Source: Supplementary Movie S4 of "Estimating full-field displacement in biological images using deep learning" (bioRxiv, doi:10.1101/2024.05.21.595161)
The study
The authors train a neural network (DEFORM-Net) on simulated displacements to estimate how every point of a microscopy image moves between two frames, and try it on videos of mouse cardiomyocytes and of larval epithelial cells (LECs) in Drosophila pupae.

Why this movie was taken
It is a demonstration on a previously existing confocal video that was not used in training. The LECs express Sqh::GFP, labelled Myosin II regulatory light chain (genotype sqh[Ax3]; sqh::GFP; sqh::GFP). Single panel. Brightness is presumably the myosin signal; hue is false colour for local compressive strain, computed from the divergence of the estimated displacement (positive means compression). No colour key is visible in the frames seen; which hue means compression is not stated in the text, though red is probably the compressive end. The paper says one cell is in view. Frames are 1 s apart; the printed clock runs 0 to 253 s. Scale bar 10 µm.

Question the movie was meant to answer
How does local strain vary over space and time in these cells, and does it bear any relation to the myosin signal?

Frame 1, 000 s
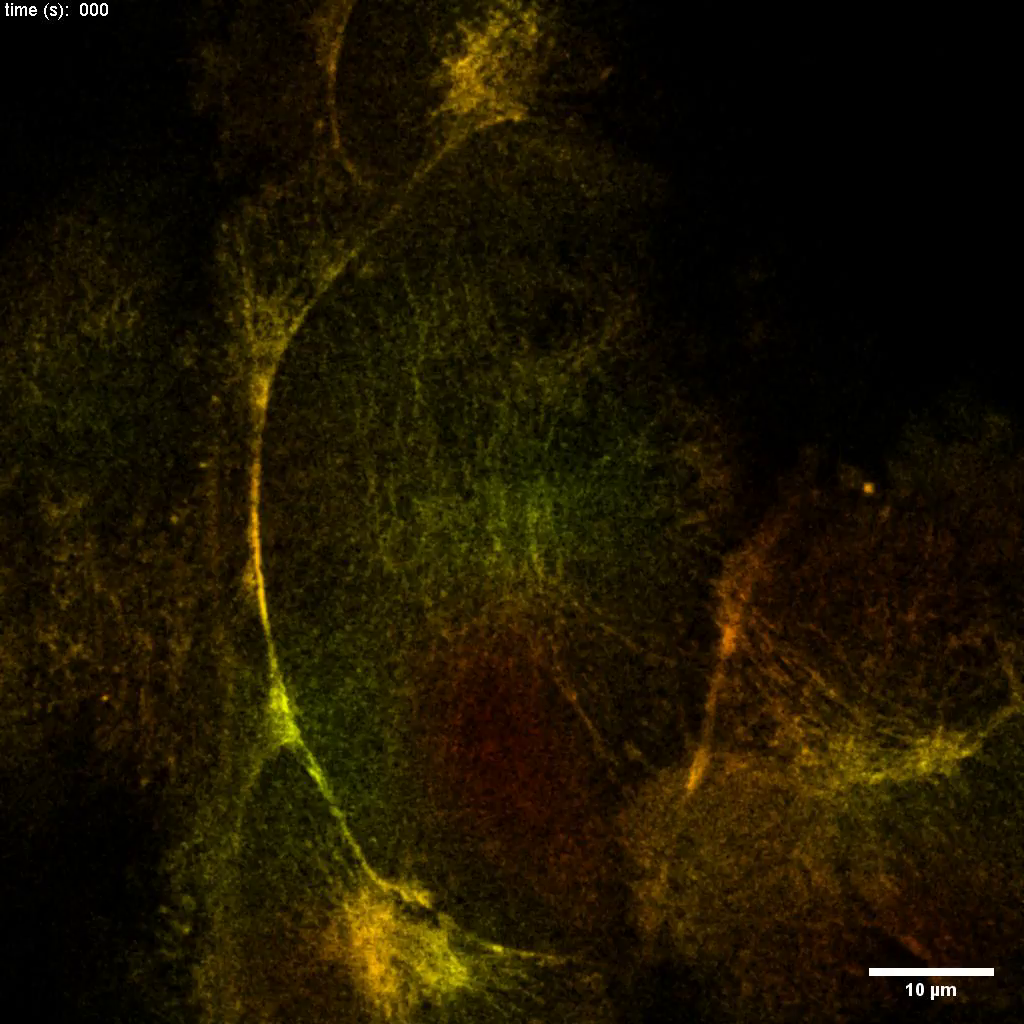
These are larval epithelial cells, the large, flat cells of the Drosophila pupal abdomen. From other work, they migrate, then constrict apically and are lost as histoblasts replace them (PMC7132776). Myosin II powers that shape change by pulling on actin in two places: cables along cell borders, and a medial network under the apical surface that can contract in pulses. Sqh::GFP replaces the missing native light chain, so brightness should follow myosin II abundance, though not its activity. The overlaid strain, estimated from frame-to-frame motion, asks whether the cortex shortens where myosin gathers.

Here, a smooth, curved cable of myosin outlines the central cell, roughly 40 by 65 µm, with small knots where borders meet. The densest myosin lies just outside it, in meshes within the upper and lower neighbours, so although the paper describes one cell, parts of adjoining cells are visible. The central medial network is sparse, with faint, roughly parallel filaments (probably the persistent bundles that Sqh::GFP marks in these cells, PMC7132776) and no strong focus, so the cell is probably between pulses. Strain is already uneven: a patch in the lower cell, probably compressing, has little myosin, whereas the filament-rich middle has a different strain value. Peak myosin and probable compression therefore do not simply coincide at this instant.

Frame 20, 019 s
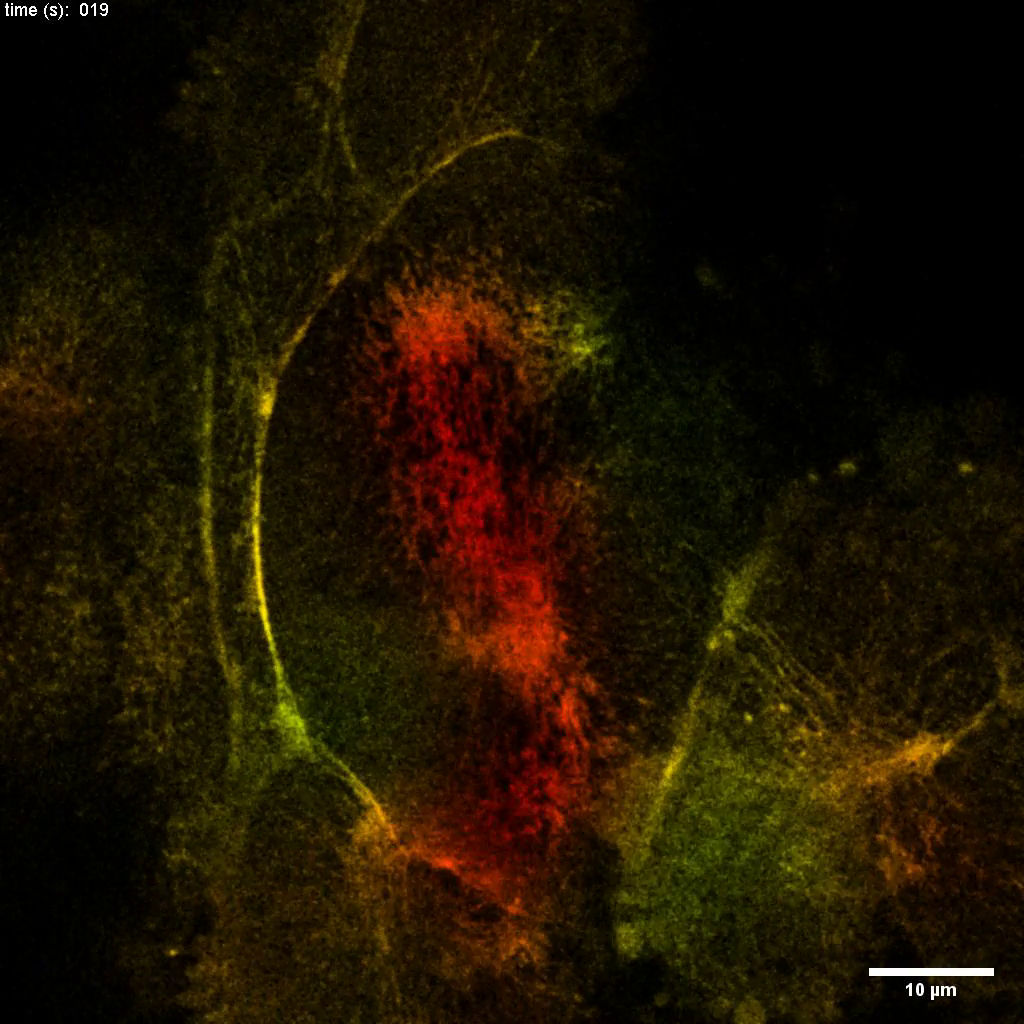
The central cell has launched a medial myosin pulse from several sites in turn. Probable compression comes first just inside the lower border, strong by 4-8 s over cortex that is still dim at 4 s, and Sqh::GFP builds there over the following seconds. Foci then gather near the upper end at about 6-10 s and in the lower middle by 10-13 s; by 16-19 s these have joined into a coarse, clumped band about 45 µm long. Filaments are probably being recruited and swept together at once. In other epithelia, pulsed Rho1 and Rho kinase drive such assembly, and Rho kinase collects with myosin in the foci of these cells (PMC7132776).

Probable compression now covers most of the band, while part of the flanking cortex has the opposite tint and may be stretching. The lower border has been drawn inward by roughly 3 µm and the paired junctional cables on the far side by 1-2 µm, so the network is probably pulling on junctions, although the curved side border barely moves. Strain in the lower-middle focus is already easing from its 16 s value while myosin stays high, so abundance and contraction rate can separate.

The meshes in the upper and lower neighbours faded within about 10 s, so they were probably those cells' own transient pulses.

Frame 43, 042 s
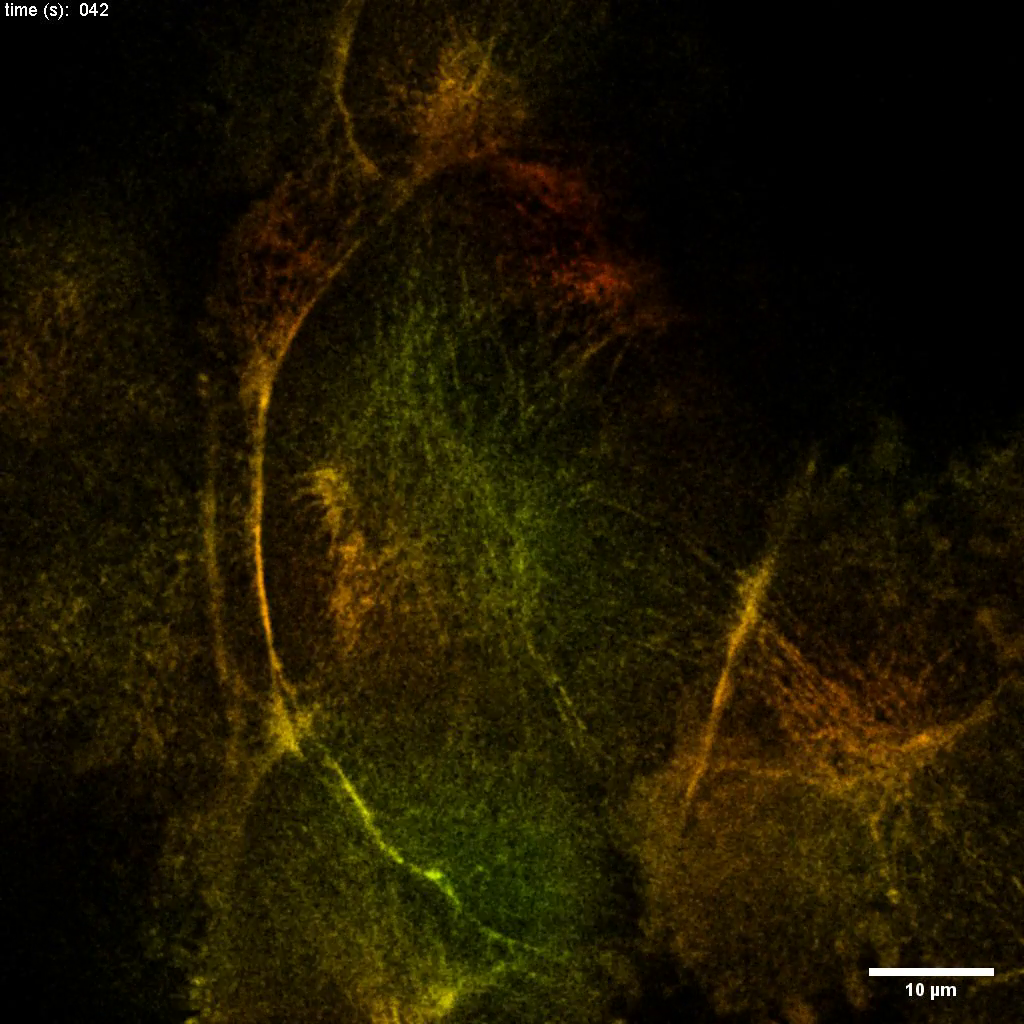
The central cell's medial pulse has peaked and is dissolving. Contraction moved up the cell: by about 23 s probable compression had deepened in a broad focus in the upper middle, while the lower-middle focus went on easing and passed neutral by 24 s with its Sqh::GFP still bright. The ends relaxed first. By 34 s the upper middle too took on neutral or probably stretching values while Sqh::GFP was still bright, and by 42 s only faint parallel filaments and a small clump near the curved side border remained. Contraction therefore stopped before the myosin was lost. Probably the network was already being pulled apart, with motors unbinding after light-chain dephosphorylation, though neither is visible here.

The lower border has moved back outward by about 3 µm, consistent with elastic recoil. The opposite side border, marked by the paired cables, moved outward about 2 µm, and the neighbour beyond it probably compressed around 34 s, so neighbours may help re-stretch this cell. The upper neighbour also pulsed, its myosin peaking near 39 s as the shared border shifted toward it; the lower neighbour pulsed at about 33 s. A new compressing myosin patch is forming near this cell's upper end.

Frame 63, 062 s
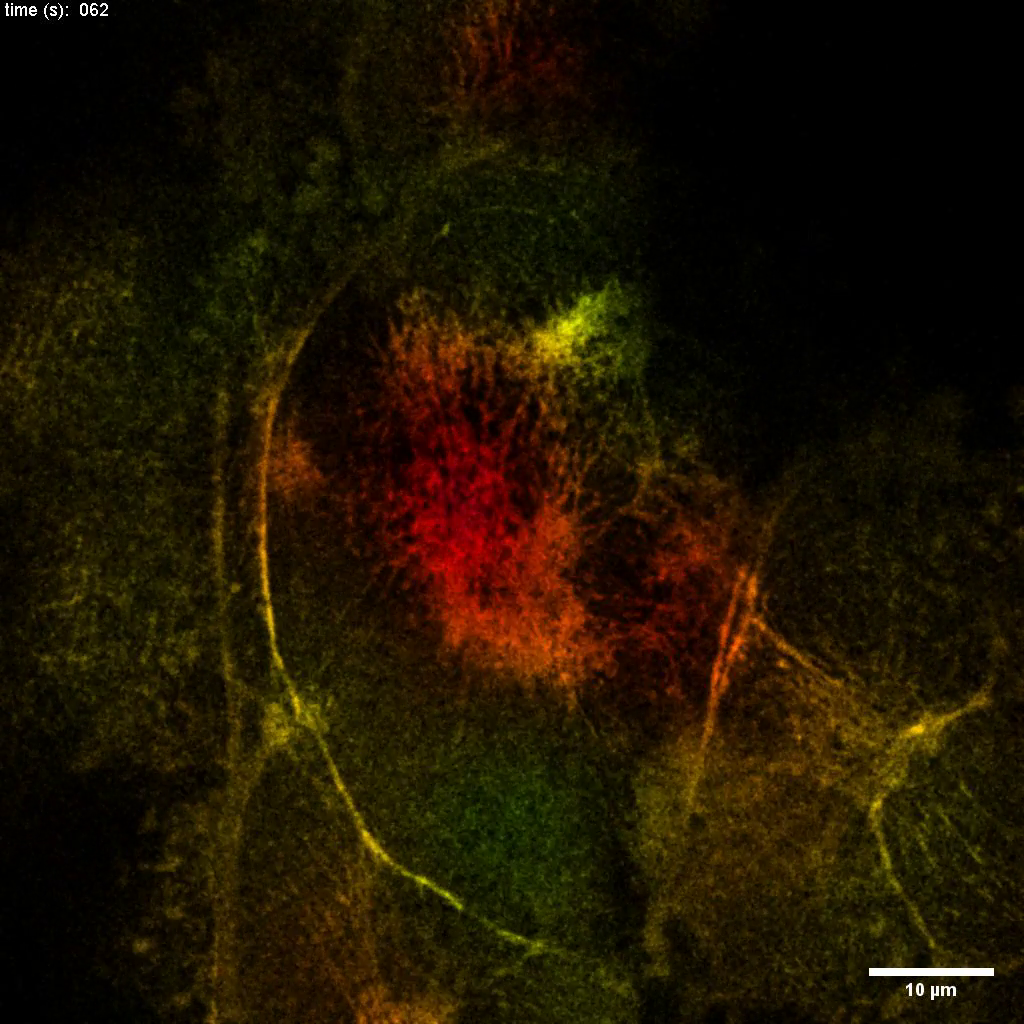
The central cell has fired a second medial pulse, about 40 s after the first, again from separate sites that then join. The small upper patch condensed first and shifted about 3 µm toward the cell middle. By 52-55 s filaments linked it along one flank to the lower middle, where Sqh::GFP accumulated until about 62 s while the mass also reached upward through the middle. The earlier clump near the curved border had gone by 49 s.

Probable compression in the lower middle appears by 52 s over dim cortex and peaks near 55-57 s, about 6 s before myosin is brightest. Inflow may therefore concentrate motors while new ones are recruited, although rapid brightening could itself mislead the motion estimate. By 62 s compression is easing there, and the still-bright upper focus is probably stretching, perhaps pulled by the newer contraction. Strain thus seems to track assembly better than abundance.

A further site has opened beside the paired junctional cables: that cortex turns to probable compression by about 60 s as its myosin roughly doubles, and the cables are drawn about 1 µm toward the cell. The lower border, by contrast, has not been drawn in; it lies within about 0.5 µm of its 42 s position.

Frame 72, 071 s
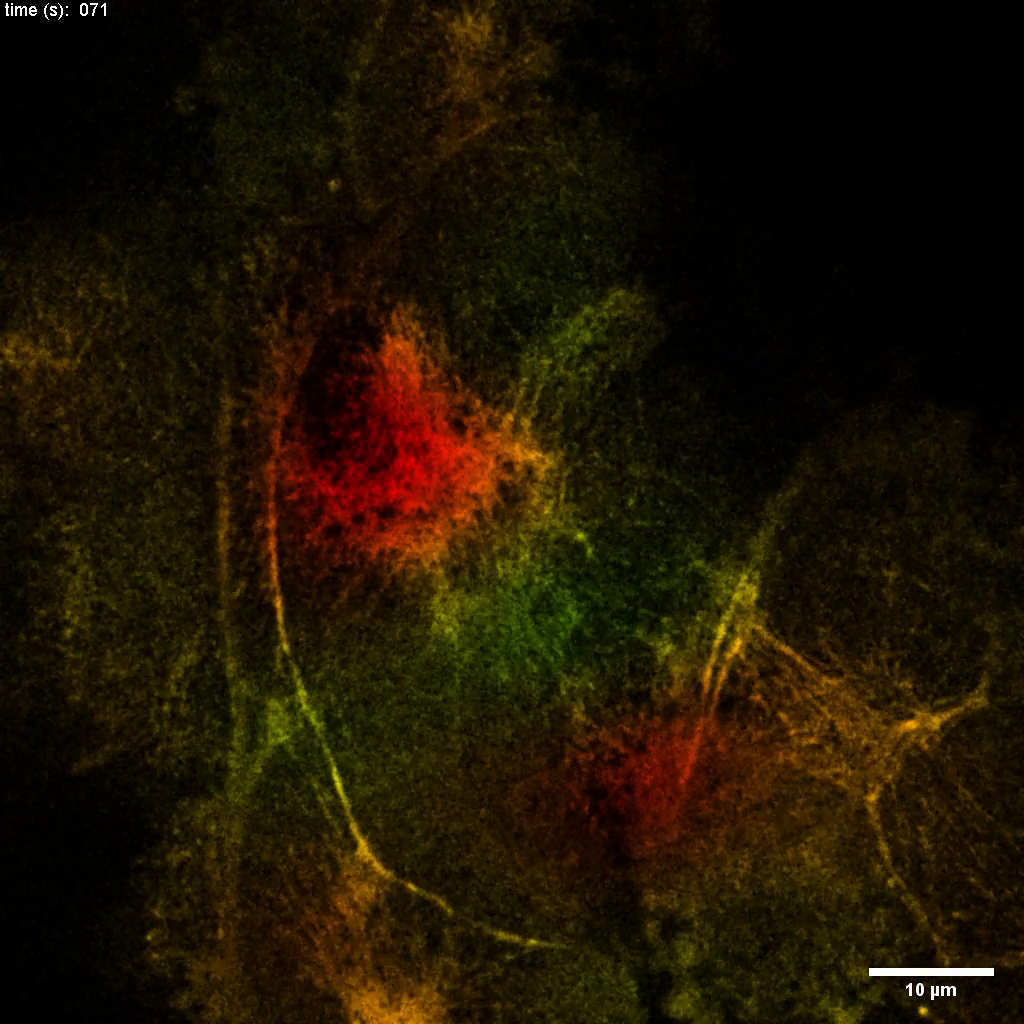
The central cell's second pulse is travelling across the apical cortex toward the curved side border, its zone of probable compression shifting roughly 8 µm in 9 s. Sqh::GFP fills formerly dim cortex beside that border while the trailing lower middle thins out. The cortex itself moves at only about 0.2-0.3 µm/s and the border is drawn inward only about 1 µm, so the shift is mostly assembly ahead and disassembly behind, perhaps following a moving zone of Rho activity, rather than bulk flow of one network.

The trailing lower middle passes to probable stretch by 66-68 s while its myosin is still bright, and fades afterward, repeating the order seen in the first pulse. The upper focus also dims, drawn out into strands toward the contracting mass, which may be pulling on both weakening regions.

The lower border is still not drawn in; a contracting neighbour may be holding it. Meanwhile the contraction beside the paired junctional cables runs down along them, from their upper part at 60-62 s to their lower end by 70-71 s, about 16 µm, with only a moderate rise in Sqh::GFP. The two cables separate and are drawn about 1 µm further toward this cell, so this strip is probably pulling on that junction. At 70 s the compressing strip and the stretching lower middle are about equally bright, so myosin abundance alone does not set the strain.

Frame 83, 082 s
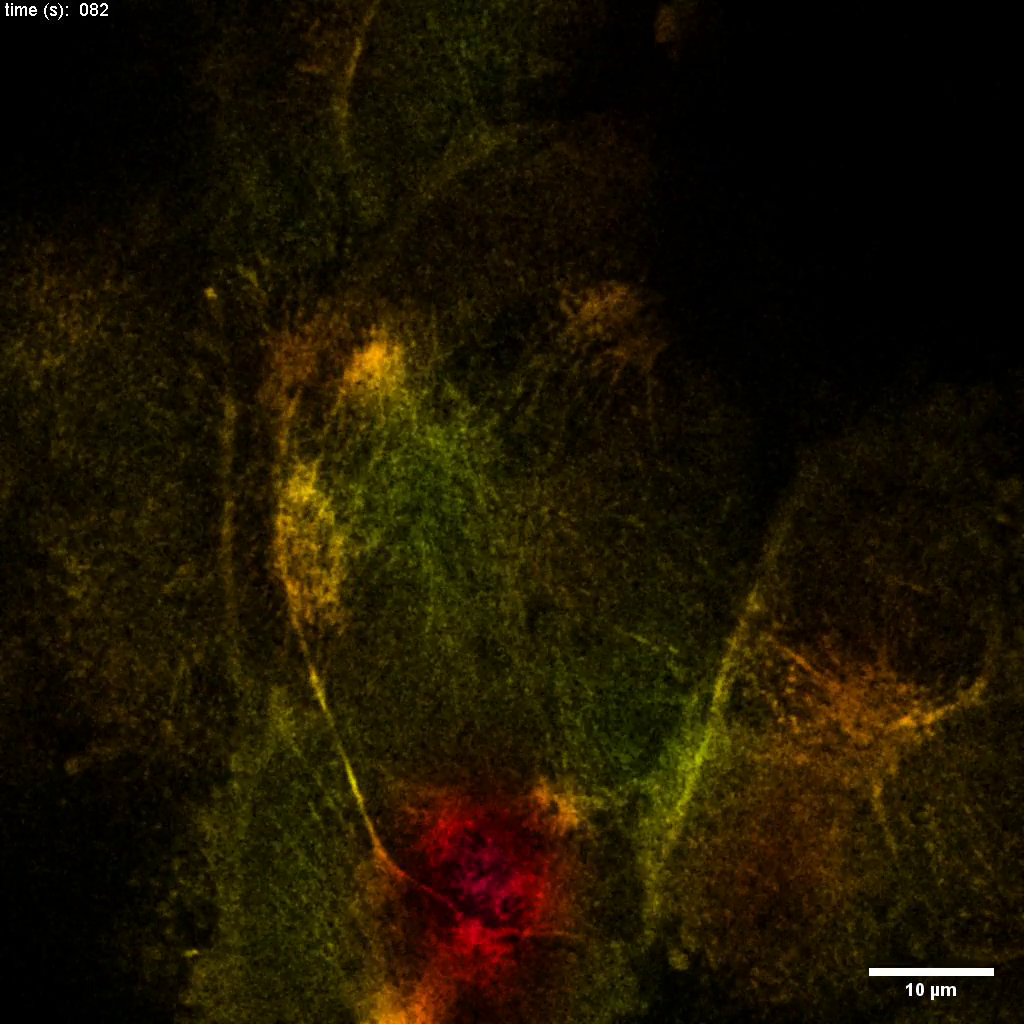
The central cell's second pulse is ending against the curved side border. Myosin there splits into a patch along the border and a compact focus near the upper end, while the mass between them loosens into faint strands. The inner focus again turns to probable stretch (78-80 s) just before it fades. The lower half of the side border has moved inward about 1.5 µm, so the pulse did pull on it modestly.

A new zone of probable compression has arisen across the lower border by 75 s and deepened through 82 s, spanning this cell and the one below, though Sqh::GFP is only moderate there. A small myosin patch that appeared at about 75 s, after the earlier compression near the paired cables, drifts roughly 3 µm toward it, suggesting that cortex is flowing in. The lower neighbour may be contributing the pull.

The paired cables now lie together as one straighter line, and the adjoining cortex has switched to probable stretch. This junction is probably being pulled taut between contracting regions.

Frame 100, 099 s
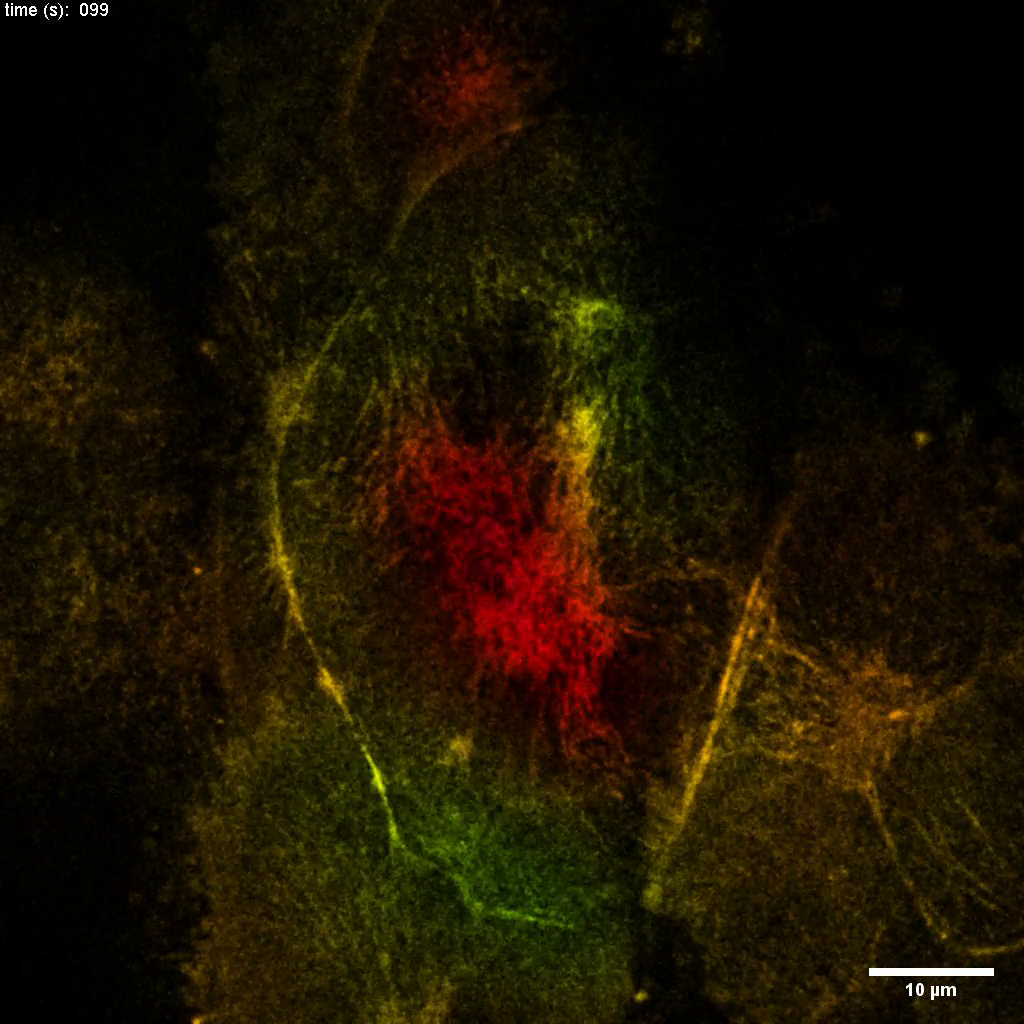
The central cell has fired a third medial pulse, about 40 s after the second, beginning at the upper corner farthest from the curved side border. A faint Sqh::GFP patch already there at 82 s seeded it: probable compression filled that corner by 85-88 s, then ran down the same flank and reached the dim cell middle, about 20 µm away, by 90 s. The cortex itself moves at only about 0.3 µm/s, so this front is not bulk flow; new assembly or tension passed along the network is likely. Compression in the middle peaked around 93-96 s as myosin condensed, then broadened toward the side border, reclaiming cortex that had been stretching as the second pulse dispersed.

The starting corner turned to probable stretch by 96-99 s with its myosin still bright, again showing contraction ending before motors are lost. By 99 s, strands also reach toward the paired cables, perhaps transmitting tension to them.

At the lower border, compression eased after 85 s, while myosin gathered until about 90 s, then dispersed as the region passed into stretch. The border itself was drawn in by about 1.5 µm between 82 and 99 s. The upper neighbour is now starting its own pulse.

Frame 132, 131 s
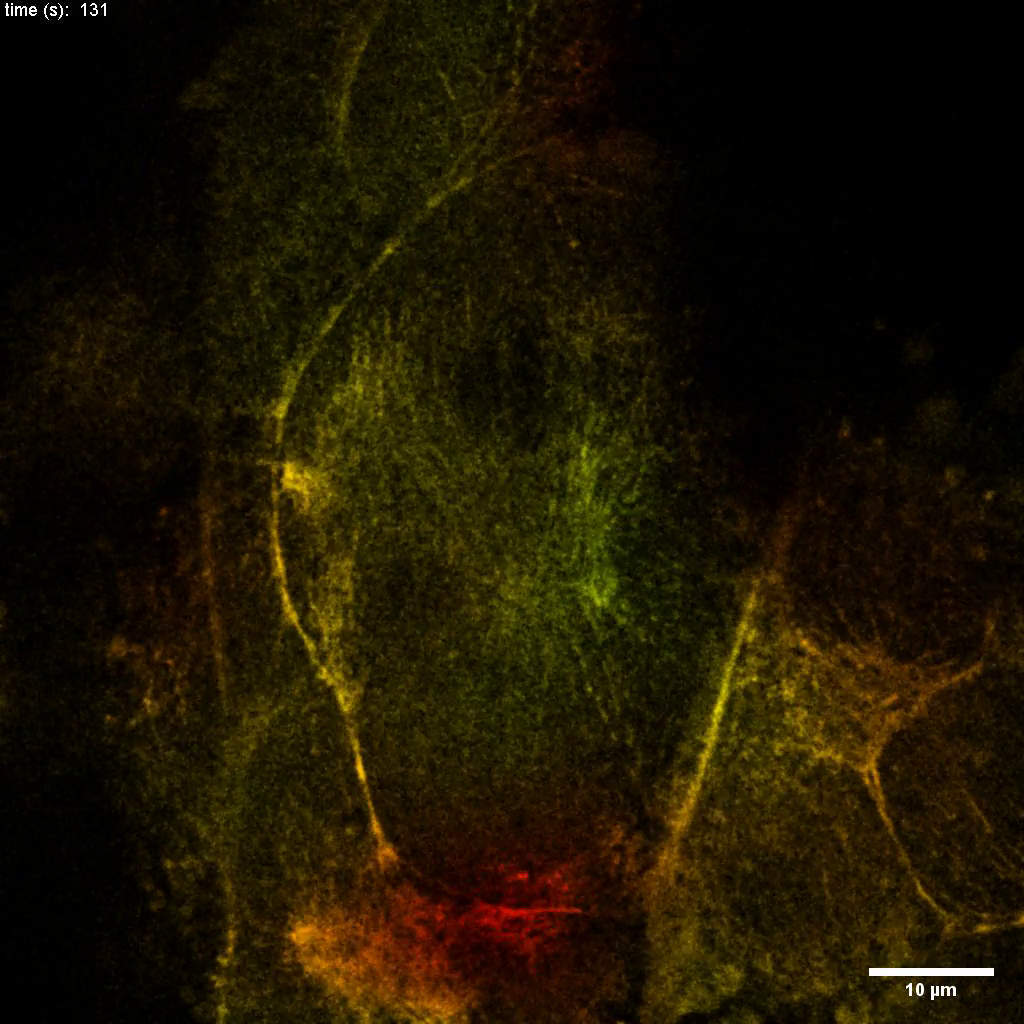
The central cell's third medial pulse sweeps toward the curved side border and disperses, repeating the second pulse's route. Probable compression withdraws toward the cell's upper half by 104 s, leaving the lower end as a compact, near-neutral focus by 110 s. That focus passes into probable stretch but keeps visible Sqh::GFP until about 126 s. The broad mass breaks into patches along the side border, mostly gone by 131 s.

The starting corner brightens again at 110-115 s, and compression runs down the opposite flank by 120 s. This resembles a weaker fourth assembly, already stretching by 131 s, so pulses probably overlap rather than follow a strict 40 s clock.

Meanwhile, the lower neighbour starts its own pulse: compression deepens there by 120 s and reaches the shared lower border, about 17 µm away, by 131 s. That probably reflects spreading assembly or transmitted tension rather than bulk flow. The paired cables, separate at 99 s, again lie as one line, perhaps because the cell's pull on them has lapsed.

